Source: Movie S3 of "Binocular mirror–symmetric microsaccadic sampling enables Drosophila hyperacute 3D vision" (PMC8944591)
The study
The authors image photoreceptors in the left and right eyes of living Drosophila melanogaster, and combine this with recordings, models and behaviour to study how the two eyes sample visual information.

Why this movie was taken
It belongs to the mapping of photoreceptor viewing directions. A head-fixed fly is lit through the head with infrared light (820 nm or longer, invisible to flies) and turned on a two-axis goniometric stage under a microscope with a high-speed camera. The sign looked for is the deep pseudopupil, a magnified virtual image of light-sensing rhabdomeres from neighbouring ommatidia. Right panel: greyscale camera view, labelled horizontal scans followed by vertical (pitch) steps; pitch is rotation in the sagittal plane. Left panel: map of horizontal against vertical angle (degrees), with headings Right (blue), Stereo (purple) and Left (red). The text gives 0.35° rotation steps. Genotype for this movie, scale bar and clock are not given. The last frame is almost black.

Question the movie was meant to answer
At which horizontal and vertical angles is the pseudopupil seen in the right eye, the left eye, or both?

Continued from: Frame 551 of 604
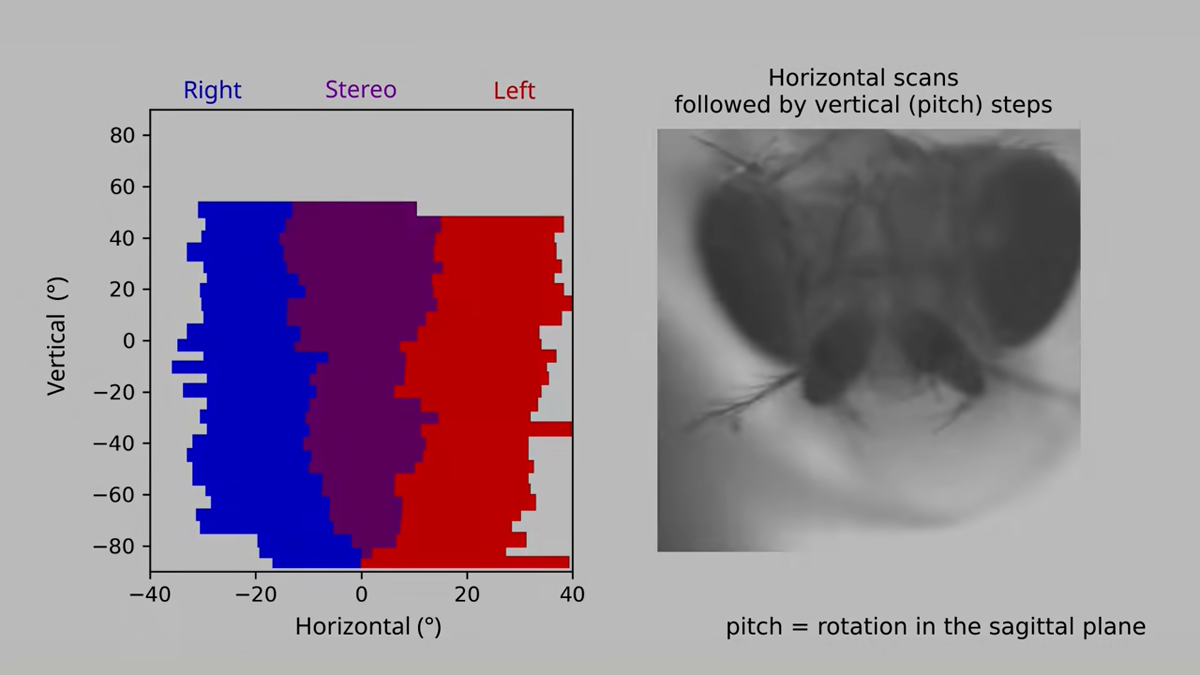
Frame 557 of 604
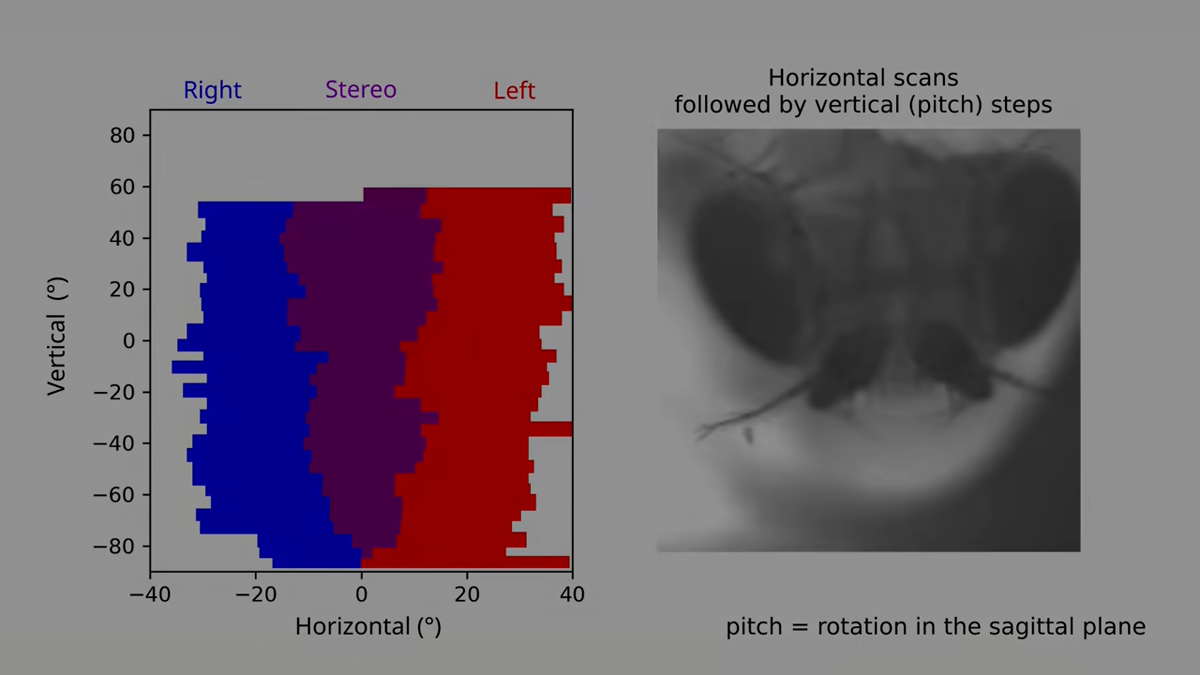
The shared field starts to narrow at these pitches, mostly on one side. The finished row near +51° is binocular from about −13° to +11°, roughly 24° against 29° in the row below, so my earlier suggestion that the broad band extends this far was premature. The left-side border has come in by about 4°, and the return sweep near +57° turns binocular at a similar angle, about +12°. Because the two rows were swept in opposite directions, the retreat is probably anatomical: fewer of the right eye's inner-margin ommatidia aim far across the midline here.

The left eye alone carries a distinct pseudopupil well inside it near +32° and a weaker one closer to its inner margin near +22°. Now, near 0°, each eye shows at most a faint glow near its inner rim, which agrees with the stereo score. The opposite border of this row is still unscanned, and the fade makes such weak signals harder to judge.

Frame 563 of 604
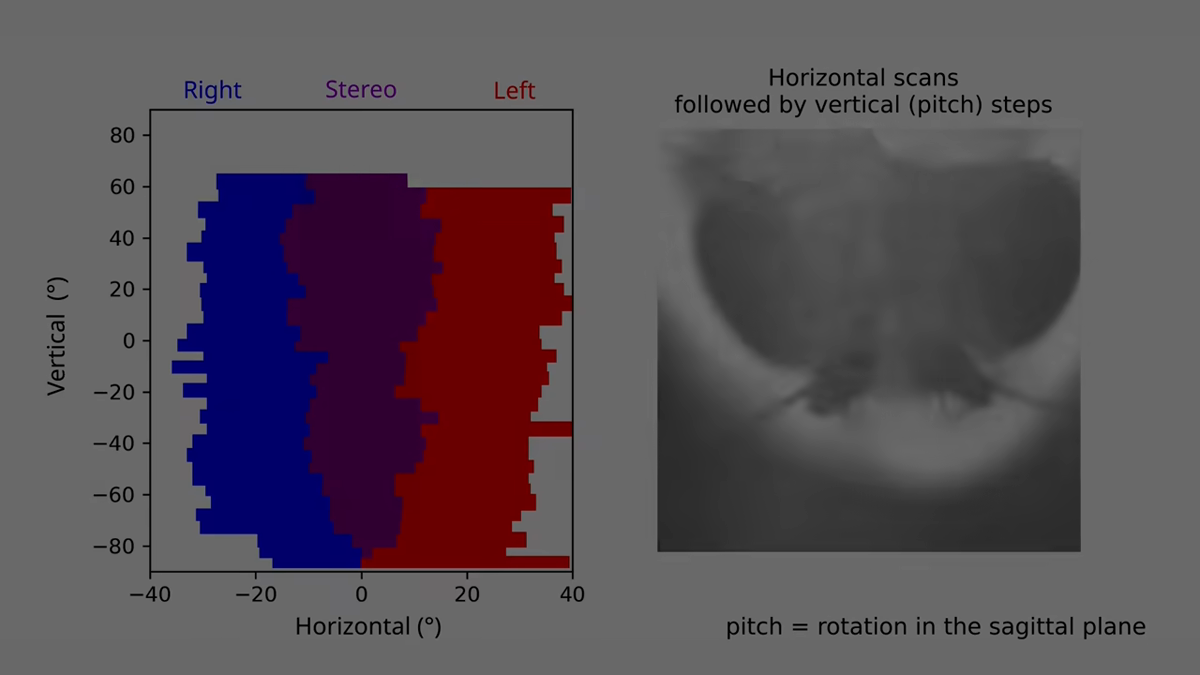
The shared field keeps narrowing at these steep pitches, and the left eye now contributes too. The finished row near +57° is binocular from about −9° to +12°, roughly 21° against 24° in the row below: the left-side border holds while the right-side one comes in by about 4°. The next row, near +62°, turns binocular at a similar −10° to −11° although swept the opposite way, so fewer of the left eye's inner-margin ommatidia probably aim far across the midline here. The narrowing I called mostly one-sided therefore becomes more balanced.

Near −21° and then, one pitch step up, near −12°, the right eye alone carries a faint pseudopupil inside its inner margin, matching its monocular score. Now, near +9°, the map still scores stereo, giving at least 19° shared in this row, but I cannot distinguish a pseudopupil in either eye. The fade and a softer image leave this last stretch resting on the map alone.

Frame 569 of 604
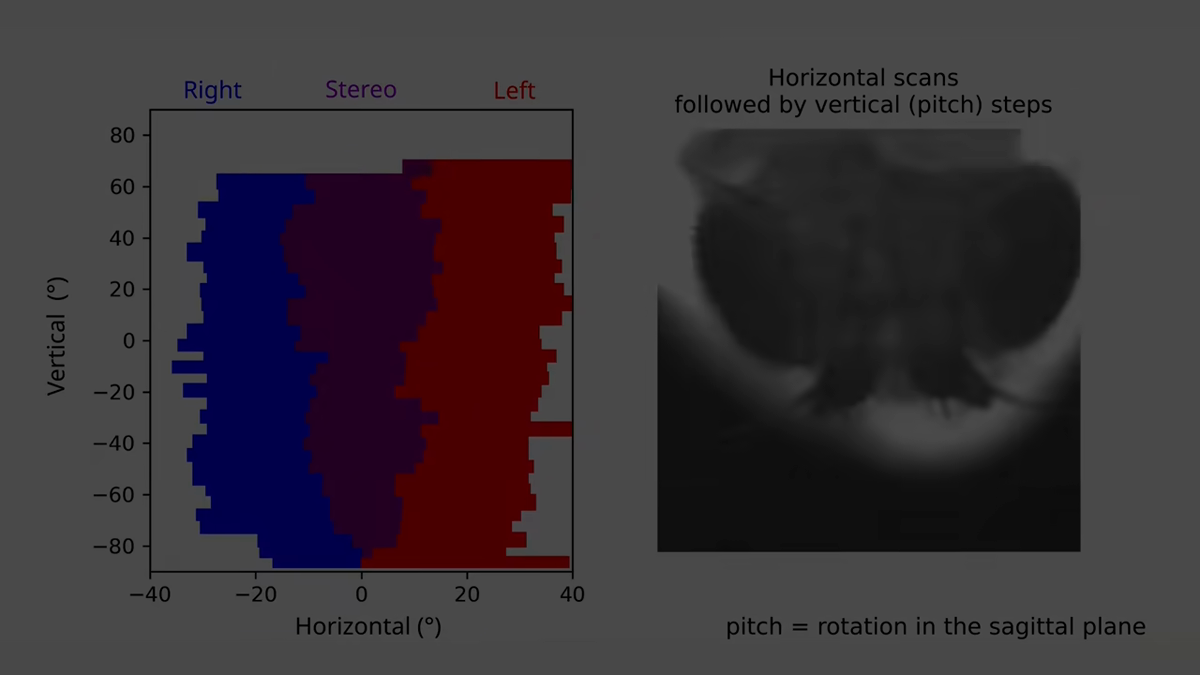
The left-side edge of the shared field moves back out at the steepest pitch so far, so the two eyes do not lose overlap steadily toward this end of the scan. The row near +62° closes with about 20° in common (−10° to +9°), but the next row, near +68°, already turns binocular at about +13°. The smooth, balanced narrowing I proposed is therefore too simple. Right-eye ommatidia may aim further across the midline again at this pitch. However, the two rows were swept in opposite directions, so a 4° shift in a border set by the right eye's weak marginal signal could also come from scoring.

Near +30° on both rows, the left eye alone carries a faint pseudopupil well inside it, so these angles remain clearly monocular. Now, near +8°, the left eye still keeps a faint compact glow that has moved to just inside its inner margin, as the handover predicts. I cannot distinguish the right eye's partner signal, so the stereo score here rests on the map. The right-side border of this row is still unscanned.

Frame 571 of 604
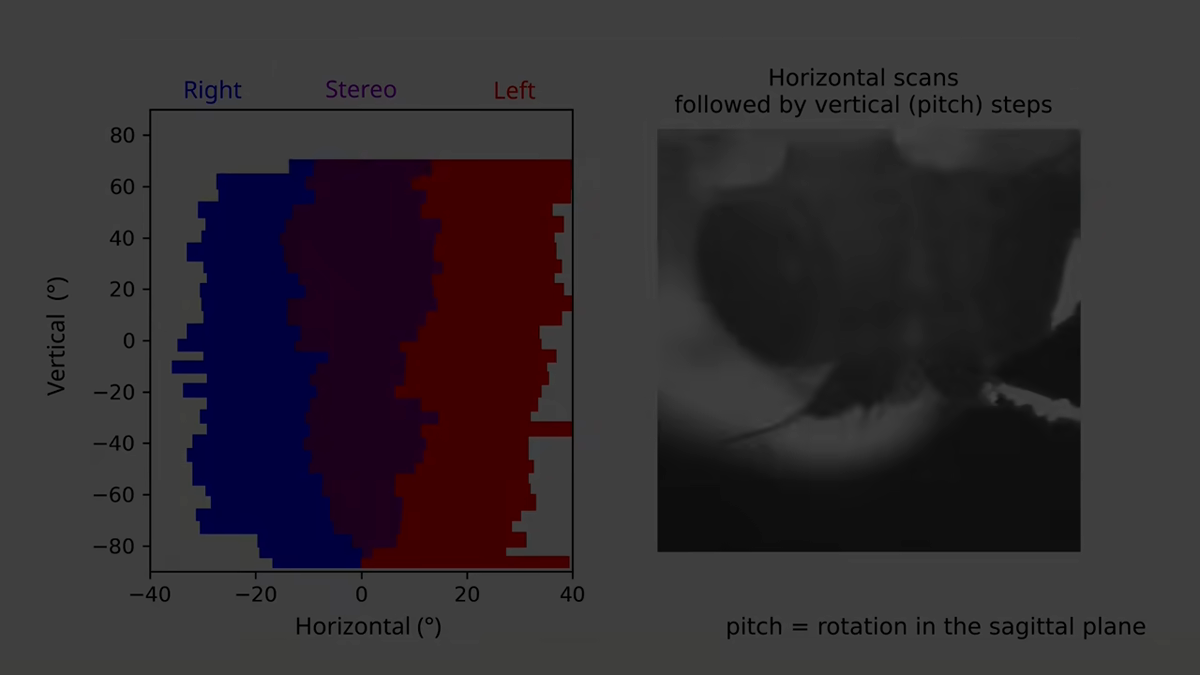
The shared field widens modestly at this pitch, almost entirely through the right eye. The row near +68° is now binocular from about −9° to +13°, roughly 22° against 20° in the row below. The right-side border, where the left eye drops out, stays within about 1–2° despite the reversed sweep, so left-eye ommatidia probably keep their reach of 9–10° across the midline. The right eye's reach of about 13° is larger; a small offset in head alignment could produce such asymmetry without any real difference between the eyes.

A fixed sweep bias is also less likely: near −29° the wider left-side limit came as the right eye's glow was fading, whereas here it comes as that glow reappears. Row-to-row scoring error remains possible.

Now, near −14°, the right eye carries a faint pseudopupil inside its inner margin, while the left eye, turned nearly edge-on, shows none, matching the return to right-only vision.

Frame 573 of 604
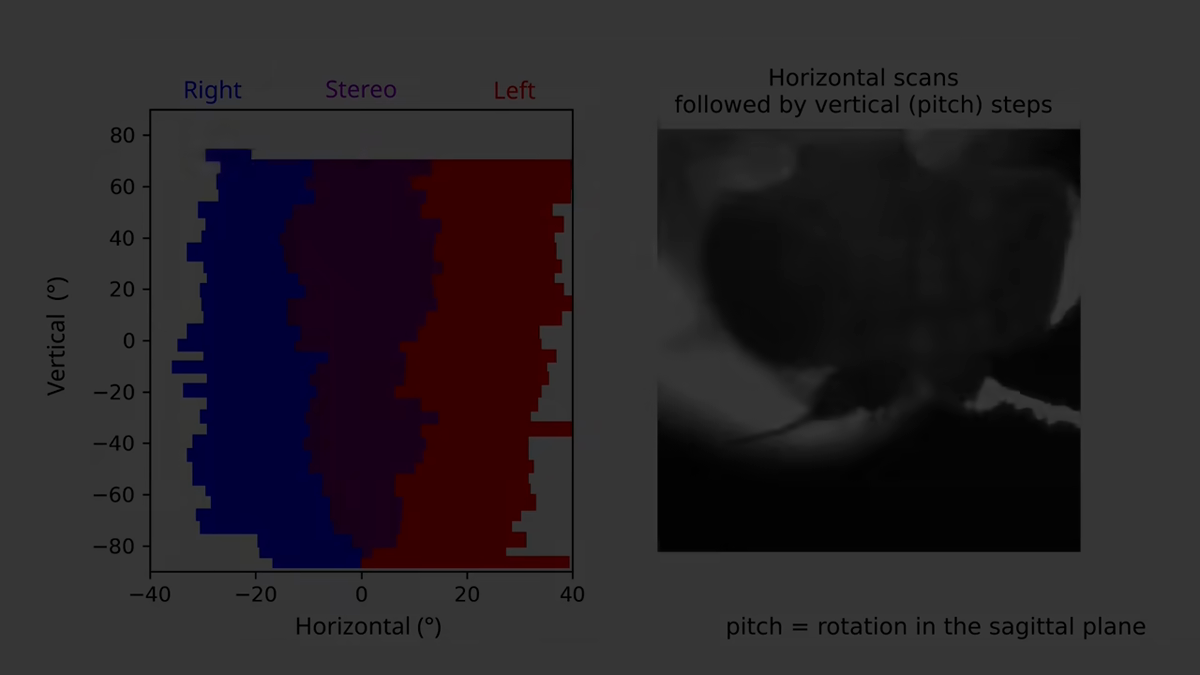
The right eye alone views the far right-hand side at the highest pitch reached so far, as in the rows below. The row near +68° closes with right-only vision from about −9° to −27°, leaving its shared strip at about 22°. The next row, near +72°, runs back from about −30° to −21° and is scored for the right eye throughout, as expected if its ommatidia keep fixed optical axes whichever way the head turns.

Now, near −21°, the right eye faces the camera while the left is nearly edge-on, so a right-eye pseudopupil should lie well inside its inner margin. I cannot distinguish one in either eye. The right eye showed a faint glow near −14° one row earlier, so the movie's fade probably hides it here, although weaker light transmission at this pitch is possible. Whether the overlap keeps widening is untested, because this sweep has not reached the stereo border.

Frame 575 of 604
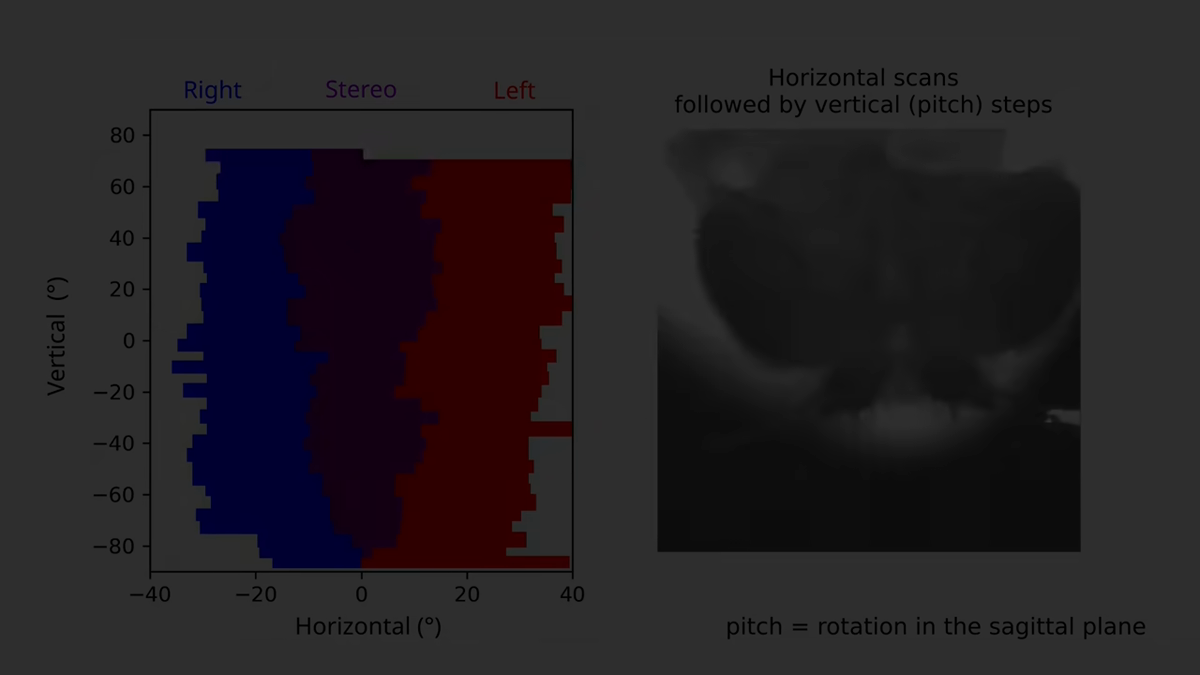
The two eyes share sightlines again at the highest pitch reached so far, and the left eye's reach across the midline holds. The row near +72° changes from right-only to stereo at about −9° to −10° and is still binocular at 0°, so at least 9° is shared. This border agrees within about 1° with the row near +68°, although the sweeps ran in opposite directions. The left eye's inner-margin ommatidia therefore probably keep a similar inward tilt over this pitch step.

The head now faces the camera almost symmetrically, where both inner margins should carry a pseudopupil. I cannot distinguish one in either eye; the faint glow on the midline lies between the eyes, so it is more likely light leaking through the head than a pseudopupil. As the movie is nearly dark, the binocular reading here rests on the map. The right eye's reach is untested until the sweep meets the left-only border.

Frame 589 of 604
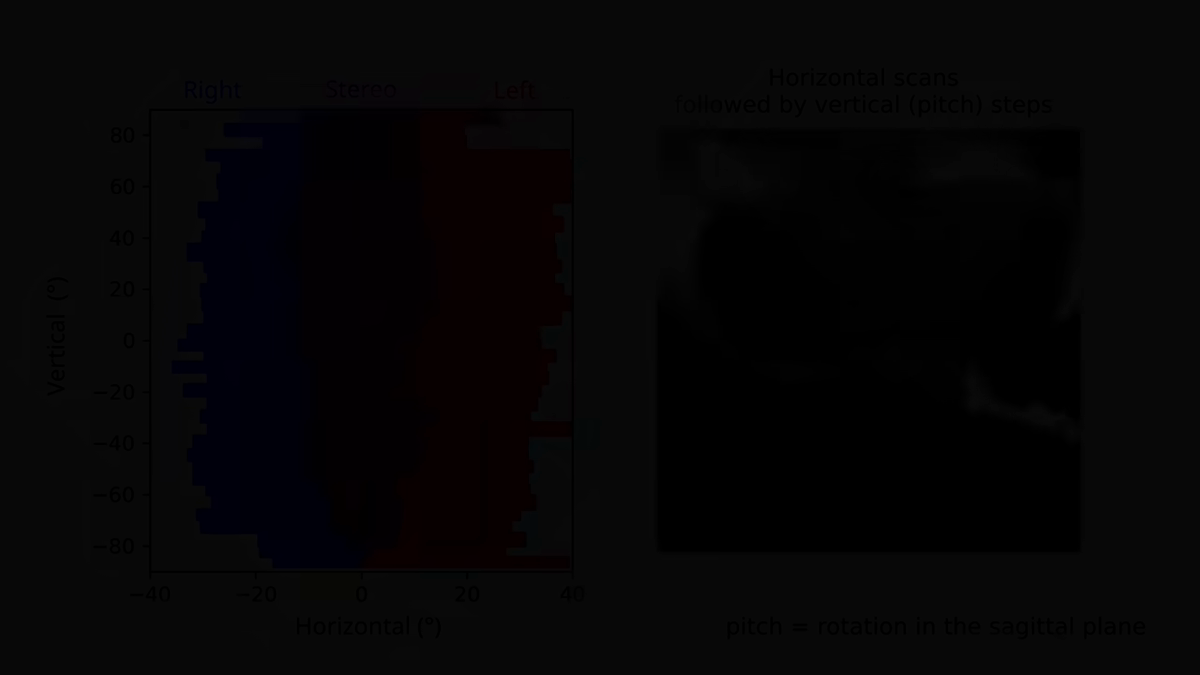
The two eyes keep a shared field to the top of the scan, near +87° vertical, so binocular overlap runs through almost the full mapped pitch range. The row near +72° closes with about 19° in common (−9° to +10°), and the rows near +77° and +82° stay close to that, with borders about 9° to either side. The right eye's reach of about 13° in the row near +68° was therefore brief. Borders agree within a few degrees across reversed sweeps, which again suggests that the inner-margin ommatidia of each eye aim roughly 10° across the midline here, although the darkened map blurs the last row's borders.

I cannot distinguish a pseudopupil in either eye, so these rows rest on the scoring alone. The faint central glow stays between the eyes as the head turns instead of passing across ommatidia, which supports light leaking through the head. It sits on the face just above the antennal bases, so it is not the ocelli, which lie further back on the top of the head.

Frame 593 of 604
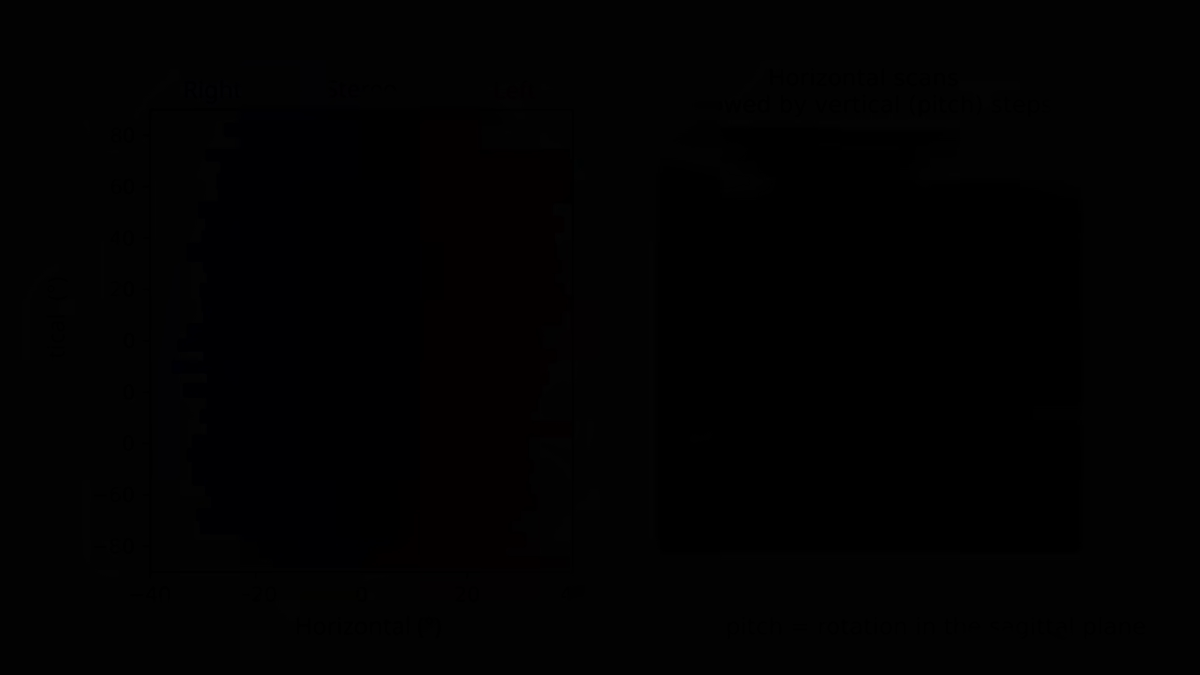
The eyes give little new biological information here: the last sweep, near +87°, appears to run on from stereo into right-only vision, to about −23°, and neither eye shows a pseudopupil as the movie fades to black. The loss of light affects the map, labels and head together, so it does not mean that the rhabdomeres stopped guiding infrared light or that the eyes lost their shared sightlines.

The left-side stereo border now looks almost straight near +11° over most pitches, although the same rows earlier ranged from about +6° to +15°. Darkening and compression can therefore flatten real variation, which weakens the borders read in the last row; the rows near +72° to +82° were read before this flattening set in. What remains well supported comes from the brighter rows: overlap varies with pitch, reaching about 29° near +30° to +45°, probably because the inward tilt of inner-margin ommatidia differs with elevation.

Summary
The fly's compound eyes have largely fixed ommatidial viewing directions. Infrared light leaves the rhabdomeres through the lenses, and ommatidia aimed near the camera together form a pseudopupil, so its presence marks a direction that eye can sample. As the head turns, the pseudopupil passes from one set of ommatidia to the next: deep in one eye, then at both inner margins, then in the other eye (frames 149–371). The scan runs from a view of the head from below to one from above.

No clock is given and the playback speed changes, so times are frame numbers only. At about −86° pitch the two fields only meet at the midline (frames 1–75). Overlap widens to about 23° near −39° (by frame 297) and 25° near −29° (frame 371), then falls to about 15° near −19° and −6° (frames 445–513). It reaches 28° near +14°, dips to 24° near +20°, peaks at about 29° near +30° to +45° (frames 545–551), then falls to about 20° near +62° and 22° near +68° (frames 563–571). These shifts probably reflect how strongly inner-margin ommatidia tilt inward at each pitch. The pseudopupil's trapezoid also turns steadily with pitch, in mirror image in the two eyes, becomes upright and elongated near −10° to −2° (frames 445–473), and then tilts the other way, marking the eyes' equator (compare PMC8894348).

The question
The movie answers this partly. From about −73° pitch upward, the right eye alone sees beyond about −5° to −15° horizontal, the left eye alone beyond about +6° to +15°, and both see the strip between; below that the strip closes, and near −86° almost nothing is shared. Frames 149, 223 and 371 and the rows leading to them show both pseudopupils directly near 0°; frames 297 and 551 show the map growing. The −86° to +50° rows are best supported, although many stereo borders rest on marginal glows I could not confirm. Rows above about +72° rest on the map alone because the movie fades. Outer limits near ±30–40° are where sweeps stopped, so total fields remain unknown. Each pseudopupil pools several ommatidia (about 18 in a similar setup, PMC8894348), so the overlap may be a few degrees generous: other work gives about 15° (PMC10103069) or less than 20° (PMC12488493). One fly is shown, and shared sightlines do not prove stereopsis.

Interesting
1. Overlap is narrow just below the horizontal and widest near +30° to +45°, in front of and above the fly. Inner-margin ommatidia may tilt inward differently with elevation, favouring binocular sampling in some directions. I am moderately sure. Repeat scans in several flies with blind scoring, and compare lens and rhabdomere axes by X-ray tomography.

2. Both stereo borders jump by 3–6° between some neighbouring rows: the right eye's reach near −29° and −19°, the left eye's near −6° and −2°. Over the whole scan the two eyes vary similarly. Weak signals and scoring could explain this, but so could retinal muscles, which can shift the photoreceptors by several degrees (PMC10103069). My confidence is low. Rescan the same rows, reverse the sweeps, and track the pseudopupil at a fixed head angle.

3. The pseudopupil often becomes faint or sliver-like at the inner margin (rows around frames 297 and 513). Fewer aligned ommatidia, or cuticle hiding them, may make the binocular edge sparsely sampled. I am fairly sure of the dimming, not the cause. Measure its brightness against angle under constant light, count the contributing facets, and record from marginal photoreceptors.

